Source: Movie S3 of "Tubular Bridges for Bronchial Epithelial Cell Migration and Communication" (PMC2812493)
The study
The authors grow primary human bronchial epithelial cells (EPs) together with human aortic endothelial cells (ECs) or lung fibroblasts, and use live and fixed imaging to study long, thin structures, called EP bridges, that connect multi-layered masses of epithelial cells (EP islands).

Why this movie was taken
It is part of the basic description of EP bridges in living cultures. It shows an EP/EC co-culture, with no drug treatment mentioned, in mixed epithelial/endothelial growth medium with 5% serum. One EP island is at the left and another at the right, joined by an EP bridge; ECs surround the islands. Phase-contrast time-lapse, inverted Nikon Diaphot, 10x phase lens; no fluorescent markers, so colours carry no label information. Single panel. Time is printed in hours at top right, 0 to 13 h; the frame interval is not stated. Scale bar 50 µm.

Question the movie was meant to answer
What happens over time to the EP bridge, to any cell material in or along it, and to its attachments at the two islands?

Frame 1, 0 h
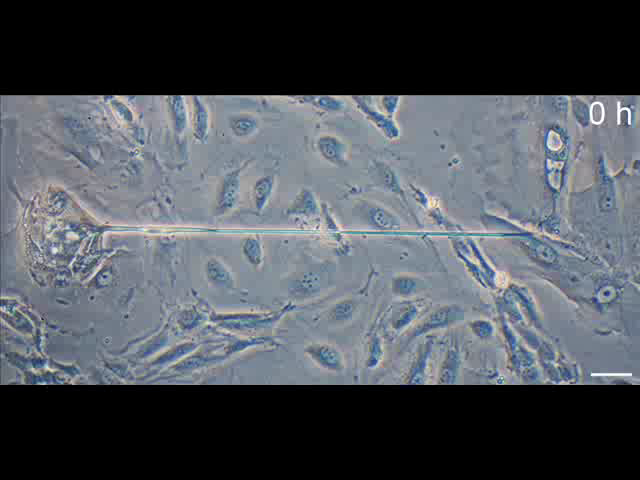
Two cell types share this dish. Bronchial epithelial cells hold together through cell-cell junctions, which in epithelia generally are coupled to actin and keratin, and they pile into multilayered islands. Aortic endothelial cells spread singly or in loose strands across the substrate between them. An EP bridge joins two islands, and the movie asks whether it is a passive tether or a living connection that carries cell material, and whether its anchorages last.

At 0 h the bridge is already complete, so its formation is not recorded. It spans roughly 500 µm, far longer than the individual cells around it, and runs almost perfectly straight over the endothelial cells rather than following their outlines. That suggests a cable under tension, held above the substrate and probably fixed mainly at its ends, though phase contrast cannot prove it is suspended or show whether it is hollow.

The left island is compact and refractile, as expected of stacked cells, and its edge draws out into a cone where the bridge leaves, consistent with pulling force spread over several cells. The opposite end tapers into flatter, elongated cells. A slight thickening near the left island may be cell material in the bridge, but one frame cannot show whether it moves.

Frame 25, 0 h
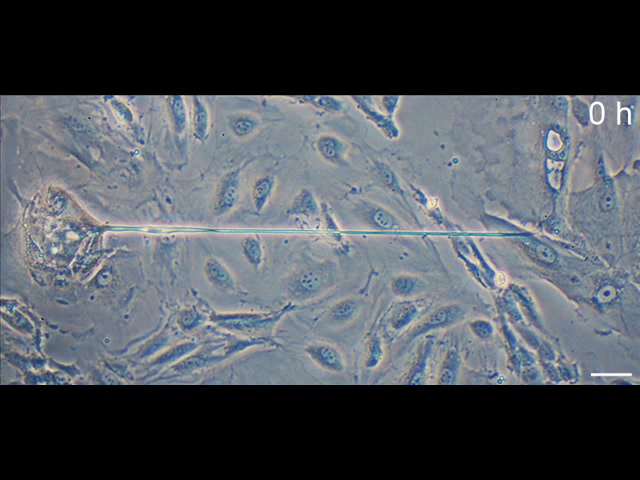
The system has not visibly changed. The bridge keeps the same straight course, the thickening near the left island has not moved, and both attachments hold. This says little about the bridge's stability, because the endothelial cells, which usually shift and ruffle within minutes to hours, are just as motionless and the clock still reads 0 h. The movie is probably holding its opening image, so the stillness should not be read as an absence of transport or as proof of firm anchorage.

The thickening is now clearer as a slender spindle in line with the bridge. That would fit a cell or cell material stretched along it, although a local bulge of the bridge itself would look similar. At the far end, the bridge runs into flat, spread cells rather than an obvious multilayered mound, so the two anchorages may carry load differently. Only later movement can test either idea.

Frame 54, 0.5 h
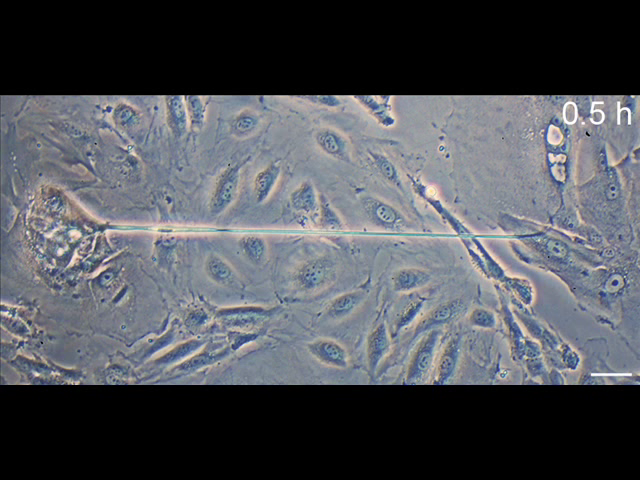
The system is now clearly active, and the far anchorage is remodelling. The flat cells holding the bridge there have shifted outward by roughly 15–20 µm relative to the left root. The images appear to have been lined up on that root, so its own steadiness is not independent evidence of firm anchorage. The last stretch of the bridge, straight at 0 h, now curves into the margin of the far cells. Probably the migrating cells are redirecting the load at their adhesions and junctions, though a loosening foothold could look similar.

The endothelial strand crossing the bridge has drawn into a tighter cord edged with short fibres, which resemble the retraction fibres cells leave as they pull back, and a gap has opened beside it. The bridge stays straight across this movement, supporting a taut cable largely independent of the cells it crosses.

The spindle near the left island lies about 15 µm farther along the bridge, and a dark mark ahead of it has advanced by a similar amount. That hints at transport, but stretching of the bridge could also contribute.

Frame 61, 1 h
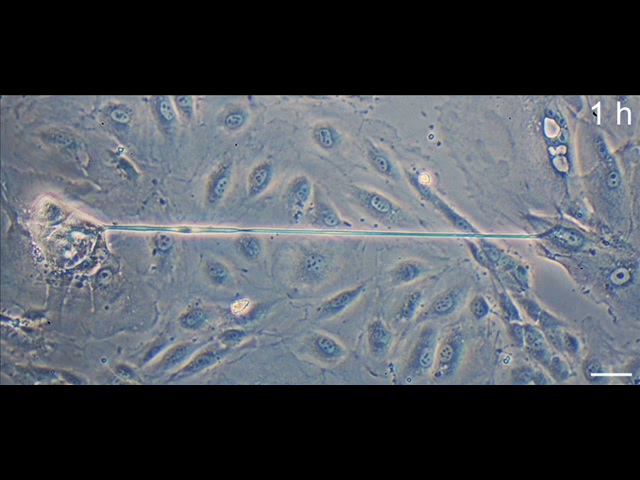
The bridge is carrying material away from the left island. The spindle has moved another 25 µm or so toward the far anchorage while the cone beside it stays put. A second dark mark farther along has advanced by a similar distance, so uniform stretching, which would barely displace anything this close to a fixed end, now looks unlikely. Cells could be crawling along the bridge. Alternatively, the bridge itself could be drawn out of the island as a unit, since the far attachment has also shifted outward by roughly 20 µm.

The left island is pulling together: its ragged lower projections have drawn in, leaving thin fibres on the substrate, and its upper edge is smoother and tauter, leading straight into the bridge. Actomyosin contraction through linked junctions is the probable cause.

At the far end, the curved last stretch is straight again and meets the pointed tip of the anchoring cell, favouring redirected load over a failing foothold.

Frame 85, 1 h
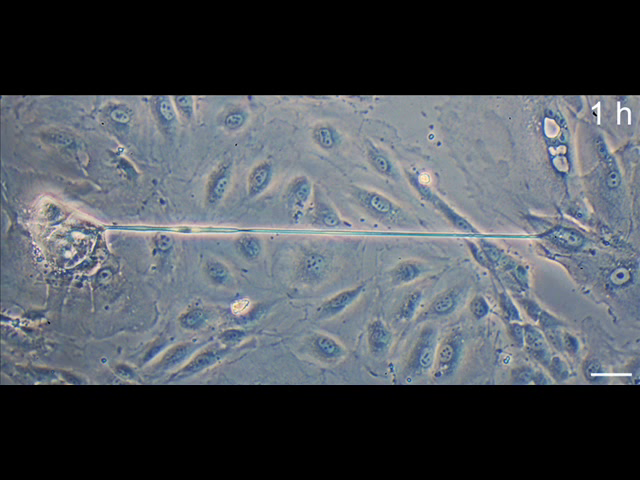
The system has not visibly changed: the spindle, both attachments and the surrounding endothelial cells are all where they were. The clock still reads 1 h, so this is probably the same recorded image held on screen, and it does not show that transport has paused or that the anchorages have stabilised.

The earlier steps do give a rough pace. The spindle covered about 35–40 µm over the first hour, which is in the range of crawling epithelial cells and of slow tissue pulling. In other cells, motor proteins carry vesicles at around a micrometre per second, so sustained transport of that kind would have crossed the whole bridge many times over. This favours a migrating cell, or the bridge being drawn along as a unit, over fast intracellular traffic. Movement of the spindle relative to other marks on the bridge would help separate the two.

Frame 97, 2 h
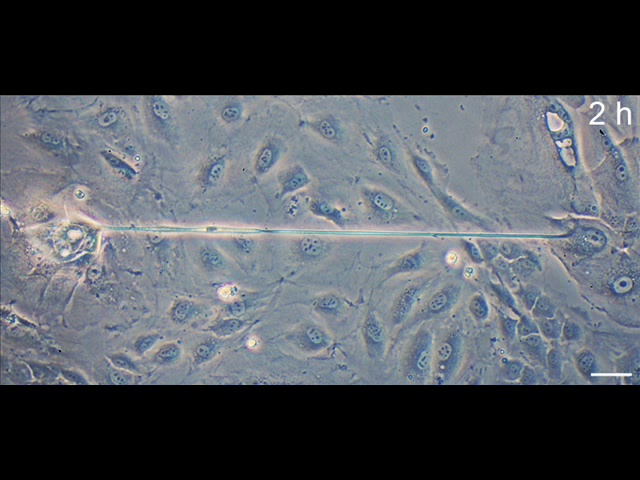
The bridge is lengthening and is probably being drawn, at least partly, out of the left island. The spindle and the dark mark ahead of it moved about 30 and 25 µm toward the far anchorage, nearly keeping their spacing, and the far anchoring cell moved outward by a similar amount. A crawling cell would be expected to change its distance from other marks, so bulk pulling now looks likelier than independent migration. The span from the left root grew by roughly 30 µm in this hour.

A small dark knob that sat at the root's upper edge earlier has also moved along the bridge, by about 20 µm. That fits material being paid out of the island, though it moved less than the spindle, so stretching or some migration probably contributes as well.

The left island is reorganising as it holds this load. Its upper cell has flattened away from the mound, while a taut edge and thicker, spreading processes now run from the root and lower side, probably bracing it through actomyosin and adhesions.

The crossing endothelial strand has separated beneath the bridge, yet the bridge remains straight, so that strand was not supporting it.

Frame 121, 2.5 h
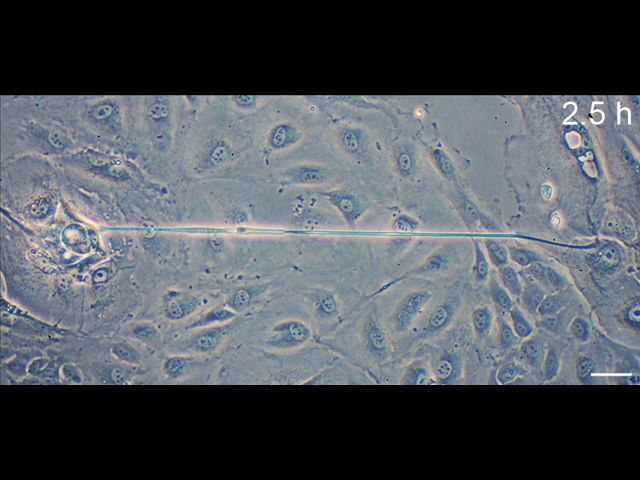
The bridge keeps lengthening, and the load path at its far anchorage is changing. The far tip moved outward by about 30 µm relative to the left root, while the nucleus of the anchoring cell moved only about 15–20 µm, so the contact itself has probably shifted over that cell. The spindle advanced almost 40 µm, faster than before, and the dark mark ahead of it about 30 µm. The mark thus keeps pace with the far tip, as expected of bridge material drawn along, while the spindle has gained on it by several micrometres. That small gain suggests that the spindle also moves relative to the bridge, as a migrating cell or shifting cytoplasm would, although contraction of one elongated cell could close the gap too.

The last 100 µm or so at the far end is now a thin, curved, dark strand that bends where it meets the flat cell margin. Probably this stretch lies on or sticks to the flat cells, so their adhesions redirect the pull; thinning or local slackening could look similar.

At the left island, the lower processes have shortened while broad, flat margins spread around the core, and the taut edges still converge on the root. Actomyosin tension is therefore probably being rebalanced without loss of the anchorage. The small knob near the root cannot be followed here, so it neither supports nor weakens the pay-out reading.

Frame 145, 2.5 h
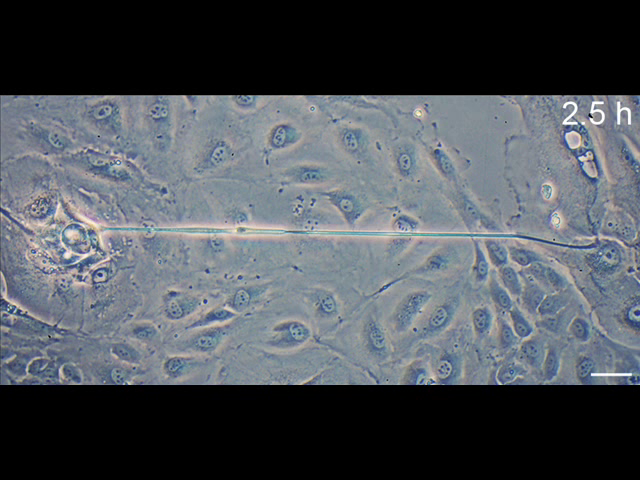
The system has not visibly changed: the bridge, its spindle, both attachments and the surrounding endothelial cells all hold the same positions. With even the endothelial cells motionless and the clock still at 2.5 h, this is probably one recorded image held on screen, so it does not show that lengthening has stopped or that the curved far strand has stabilised.

The still view does show why the small knob near the left root is lost. Just beyond the root, the bridge crosses a round body containing dark spots, which looks like the nucleus and nucleoli of a flat cell lying beneath it, and a knob carried along the bridge at about its earlier pace would now lie against those spots. At 2 h the same nucleus lay almost 30 µm farther along than the knob, so the knob was a separate object then. Its earlier movement therefore still suggests that material left the island, but it cannot test whether this continued.

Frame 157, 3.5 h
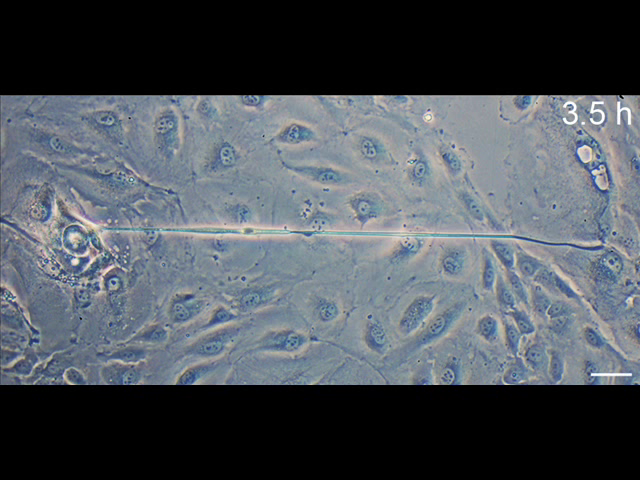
The bridge is still being drawn toward the far anchorage, but much more slowly. The spindle and the front of the dark segment ahead of it each advanced only about 8–10 µm in this hour, against roughly 40 and 30 µm in the previous half hour, and their spacing barely changed. The far tip moved outward by a similar 10 µm or so relative to the left root, so movement along the bridge still follows the far cells rather than keeping a crawling cell's own pace.

The dark far strand has straightened, while its bend stays at nearly the same place. This argues against slackening and suggests that the bridge contacts or adheres at the flat cell margin, which redirects the pull.

A small dark bulge now projects from the underside of the dark segment. It could be cell material gathering in the bridge, or a process from the cell beneath.

At the left island, two cells have moved 15–20 µm outward from the lower side, and beaded fragments resembling retraction remnants lie beside the root. The refractile core keeps its place, so the anchorage probably depends on the core and its taut upper edge.

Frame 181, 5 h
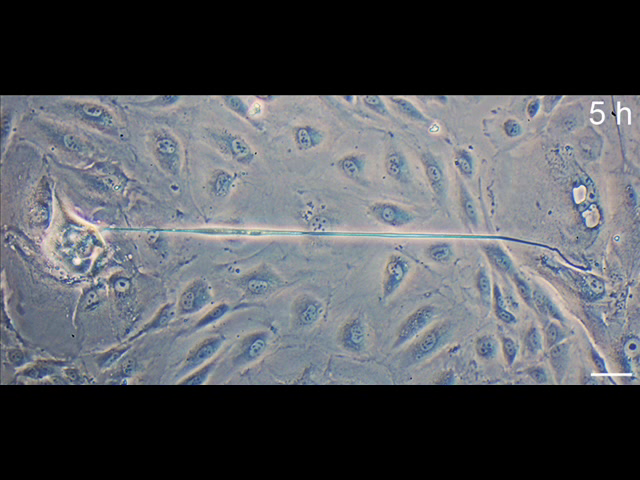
The bridge has stopped lengthening because its far anchorage has changed direction. The anchoring cell has moved roughly 35–40 µm sideways and slightly back toward the left island, and the bridge tip has travelled with it, so the attachment still holds. The neighbouring vacuolated cell moves the same way, suggesting that the flat far sheet shifts collectively. The final strand now follows a kinked path while the main span stays straight. Probably local adhesions to the flat cells hold the kink and isolate the span's tension, although some slackening at the far end, which I argued against at 3.5 h, is again possible.

The spindle has become a longer swelling with several granules, advancing little. This fits an elongated cell or cell material spreading within the bridge. The dark bulge ahead has gone, so it gives no evidence of lasting accumulation.

The left island has rounded into a compact, bright mass with concave edges stretched to neighbouring cells. Actomyosin contraction probably pulls it inward while its root holds.

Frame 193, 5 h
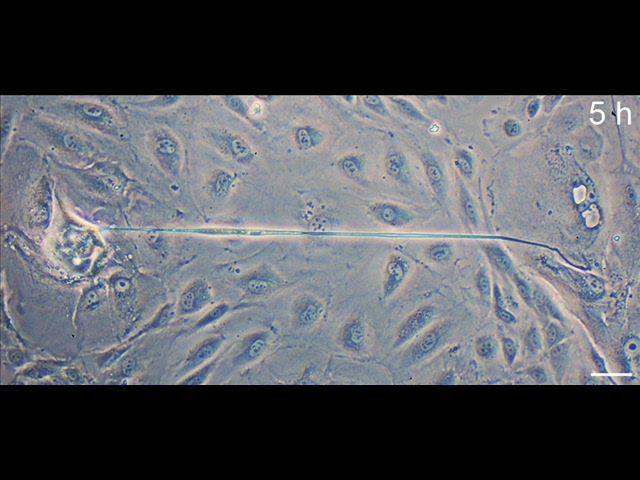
The system has not visibly changed: the bridge, its granular swelling, the kinked far strand and both attachments are where they were. The endothelial cells are equally motionless and the clock still reads 5 h, so this is probably one recorded image held on screen. It does not show that the bridge has reached a stable length or that the far cells have stopped shifting.

The still view does sharpen one mechanical point. A free cable under tension would run straight between its ends, yet the far strand bends where it meets the endothelial cells lining the flat sheet's edge, then kinks again before reaching the anchoring cell. Either the strand is held sideways at those points, probably by adhesion to the cells beneath, or it carries little tension. The main span is still straight, which favours adhesion near the first bend taking up its load, but only later movement can separate the two.

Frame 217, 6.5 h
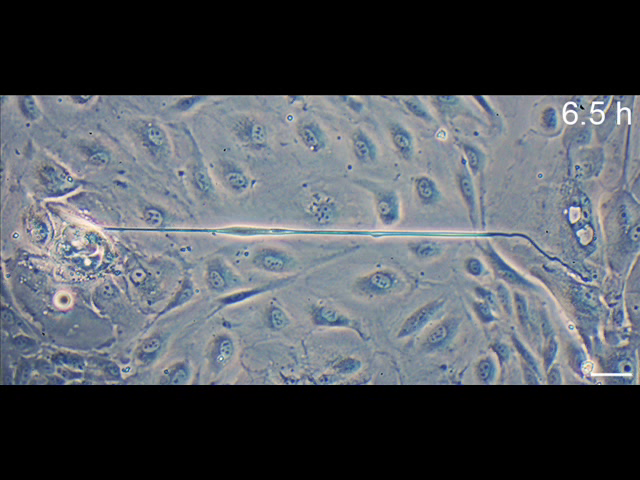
The bridge's material has redistributed while both attachments hold. The granular swelling has become a fuller spindle about 25 µm farther along, trailing a thin, dark stretch back to the root. The far tip moved mostly sideways, by about 10–15 µm, with little outward gain. This weakens my reading that the bridge is simply drawn out as a unit, and favours an elongated cell or cell material shifting within it. A small bulge farther ahead cannot be matched to the earlier dark mark, so spacing no longer tests this.

The far strand is wavier, and its first bend lies about 30 µm farther out. Probably the bridge has peeled from an old contact and carries little tension beyond the new one, while the main span stays straight.

The left island has relaxed: its tall concave edges have flattened and its margin has spread around the core. The taut upper edge still meets the root, so the anchorage does not require the strongly contracted shape seen at 5 h.

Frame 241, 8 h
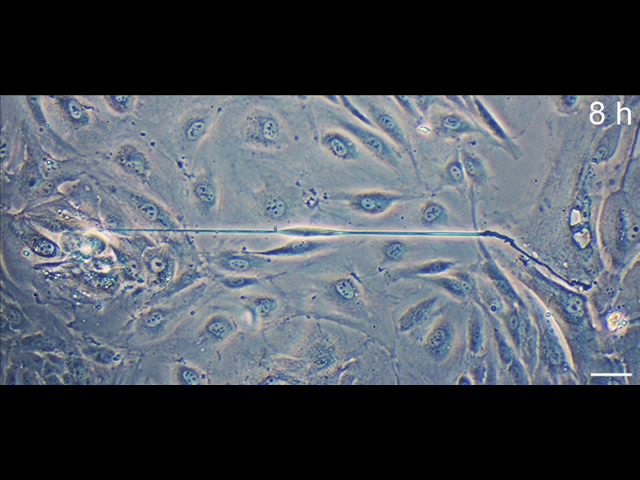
The bridge is now clearly carrying cell material along itself. The spindle travelled about 75 µm toward the far anchorage in 1.5 h, its fastest sustained run since the bridge stopped lengthening, while the distance between the left root and far tip changed by only about 10 µm. With the ends this steady, pulling by the far cells cannot explain the run. Moving the bridge as a unit would require cable to leave the left island and gather at the far end. An elongated cell crawling along the bridge now looks likeliest, with the span behind it left thin and even. About 50 µm/h is brisk but plausible for epithelial migration; a slug of cytoplasm squeezed along by contraction remains possible.

The far strand has become thicker, darker and beaded, with its bend back near the crossing endothelial cells. Probably slack has been gathered up there, though accumulating material could look similar. Some cable movement therefore cannot be excluded.

The left island is flattening into spread, granular cells around a small bright core. Its former taut upper edge is no longer distinct, yet the root holds, so that edge is not essential to anchorage.

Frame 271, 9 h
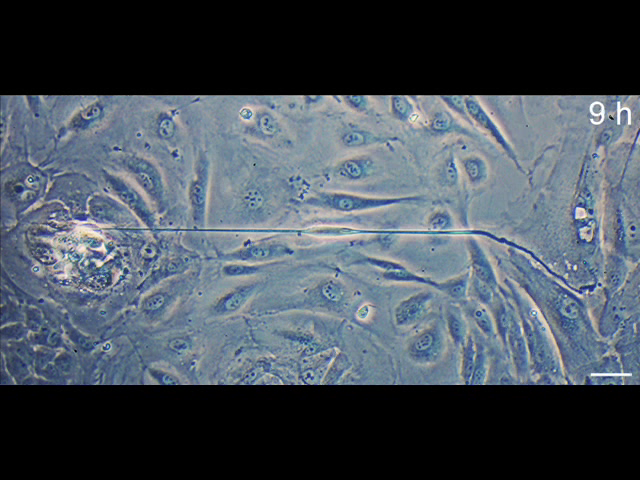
The spindle is still travelling along an anchored bridge, now more slowly: it has moved about 25–30 µm toward the far end in the hour, while the left root and far tip have barely shifted. Movement between nearly fixed ends again favours an elongated cell migrating along the bridge over the bridge being drawn out as a unit. The spindle is also shorter and fuller, and a tiny dark knob at its rear appears to have advanced with it. A crawling cell pulling in its tail could do this, though a contracting slug of cytoplasm could too.

The far strand has lost much of its beading and now leaves the span in a smooth curve. Its bend has shifted back slightly with the endothelial cells beneath, supporting contact with them. The beads were therefore probably transient slack rather than lasting accumulation.

The left island has gathered again into a rounded, refractile, granular mass, reversing the flattening at 8 h. It probably alternates between actomyosin contraction and spreading, and its root holds through both.

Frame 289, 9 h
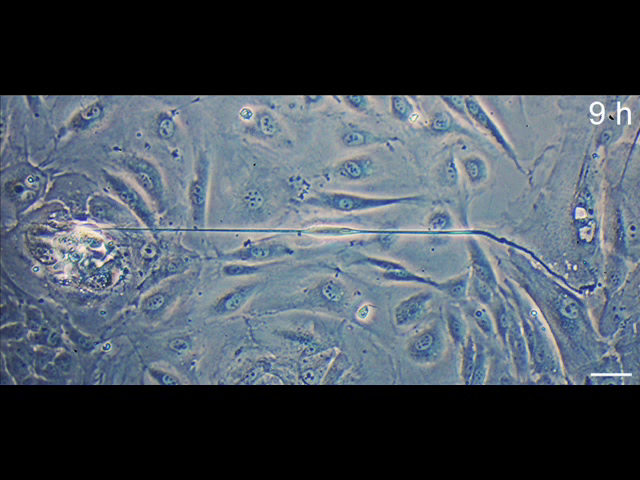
The system has not visibly changed: the spindle, the far bend, both attachments and the surrounding endothelial cells all hold their positions. The clock still reads 9 h, so this is probably one recorded image held on screen, and it does not show that the spindle has stopped or that the left island has finished contracting.

The still view does help place the far strand. The main span has a bright halo and a pale core, but where the bridge meets the crossing endothelial cells it abruptly becomes dark with little halo. In phase contrast that shift fits a change in height or thickness, so the bridge probably runs above the cells up to this point and then descends onto the flat far sheet. This supports the bend as a contact that carries the span's tension, leaving the strand beyond free to curve. A small knob remains just past the bend, so the beading has not cleared completely.

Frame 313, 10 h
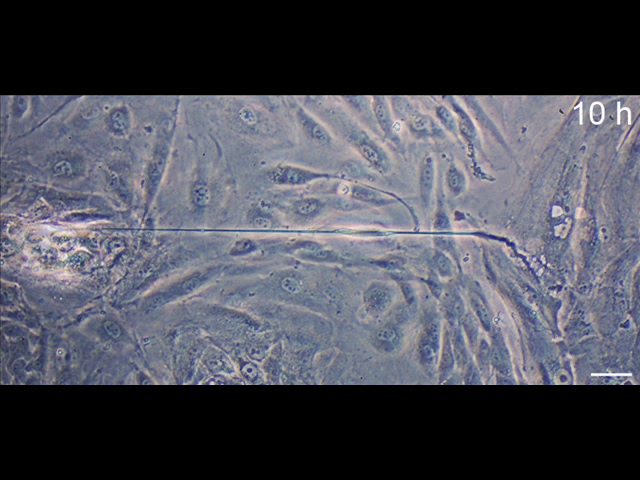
The spindle keeps travelling along the bridge, advancing about 40–50 µm in this hour while the left root and the bend stay nearly in place. It has also lengthened again, as expected if an elongated cell alternately stretches and pulls in its rear, though a moving slug of cytoplasm is not excluded.

The far anchorage is giving ground. The vacuolated flat cell has moved about 30 µm back toward the left island, and the dark strand beyond the bend is now shorter, thick and ragged, fading out beside a cluster of refractile vesicles. The strand has probably recoiled or bunched as its tip loosened, but lower contrast may hide a thin remaining link. The main span stays straight, strengthening the view that contact at the bend carries its tension.

The left island has spread lengthwise, and taut streaks converge on the root again, so load is probably shared through its upper cells. Its bright core is hazy and out of focus, so whether it is thinner cannot be judged. An endothelial process now reaches the bridge without deflecting it, perhaps passing beneath.

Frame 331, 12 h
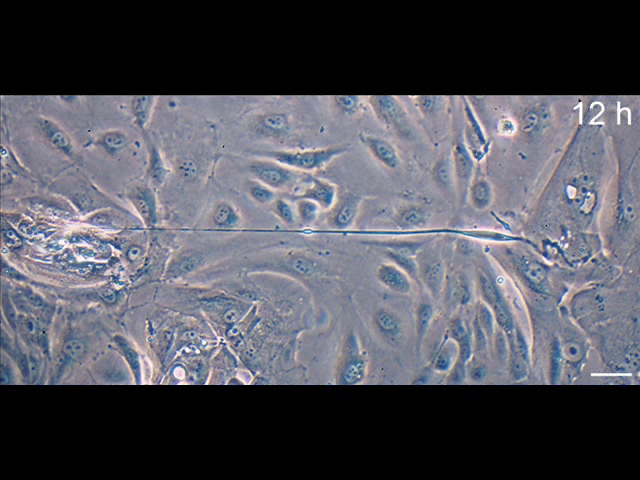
The bridge has delivered its travelling material almost to the far anchorage. The spindle, now long and tapered, lies just short of the flat far cells, roughly 150 µm beyond its 10 h position, while the left root has barely shifted. If it is the same spindle, it averaged about 75 µm/h, the fastest sustained pace yet. This again favours an elongated cell migrating along the bridge over bulk pulling, though a moving slug of cytoplasm remains possible. A new small bead sits where the thin left span meets a thicker stretch, and may be material left behind.

The far link did not fail, as I suspected at 10 h: the spindle's leading tip meets ragged dark material beside the vacuolated cell, which has moved outward again. The strand there is straighter, so its slack has probably been taken up.

The left island has regained a refractile core inside a broad, flat skirt. Bright folds fan into the root, suggesting several cells share the bridge's tension.

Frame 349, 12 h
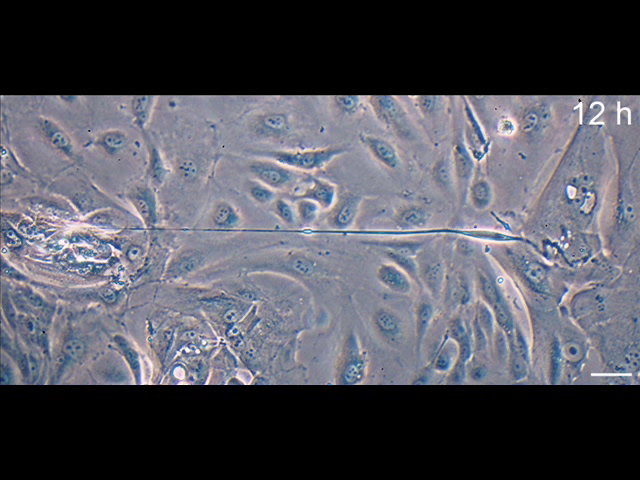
The system has not visibly changed: the spindle, the bead behind it, both attachments and the surrounding endothelial cells all hold their positions. The clock still reads 12 h, so this is probably one recorded image held on screen, and it does not show that the spindle has stopped or docked at the far cells.

The still view does help with what is travelling. The spindle's swollen part is roughly 75 µm long and under 10 µm wide, tapering at both ends, which suits a single stretched cell, although no nucleus can be made out to confirm it. The bridge behind it stays thicker for nearly 200 µm, back to the bead, while the stretch toward the left island is thin. That is long for one cell's tail, so the bridge probably also holds trailing cytoplasm, or further flattened cells, between bead and spindle. Whether the bead follows the spindle would help separate these.

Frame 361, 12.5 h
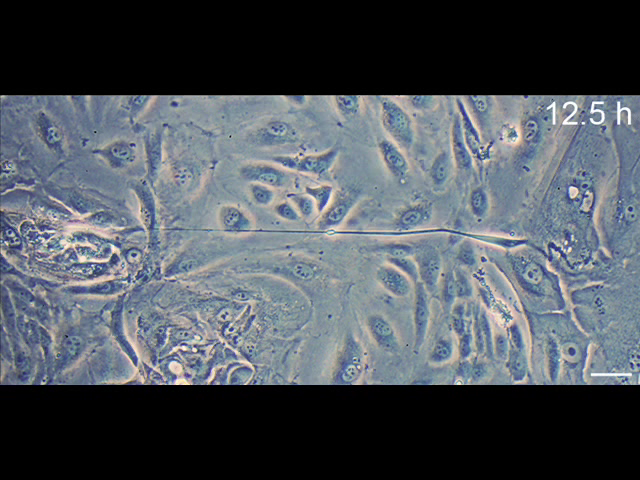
The bridge is moving its whole thickened section toward the far anchorage. The bead behind the spindle has advanced about 30 µm and still marks where the thin left span meets the thicker stretch, so the bead and this trailing material travel with the spindle. The bead is therefore not simply left behind, as I suggested at 10–12 h.

The spindle's widest part moved about 25 µm but its leading tip only about 10 µm, leaving the front blunter. The body is probably catching up with a front slowed where the strand meets the far cells. A stretched migrating cell with a long tail fits, perhaps with followers, though a slug of cytoplasm could also bunch up there.

Both attachments hold. The strand still joins the tip to the ragged dark material, which has shifted outward slightly, and a raised flat-cell margin now meets its foot, possibly sharing load. The left island has compacted around its core, while an elongated cell now crosses near the root without bending the bridge.

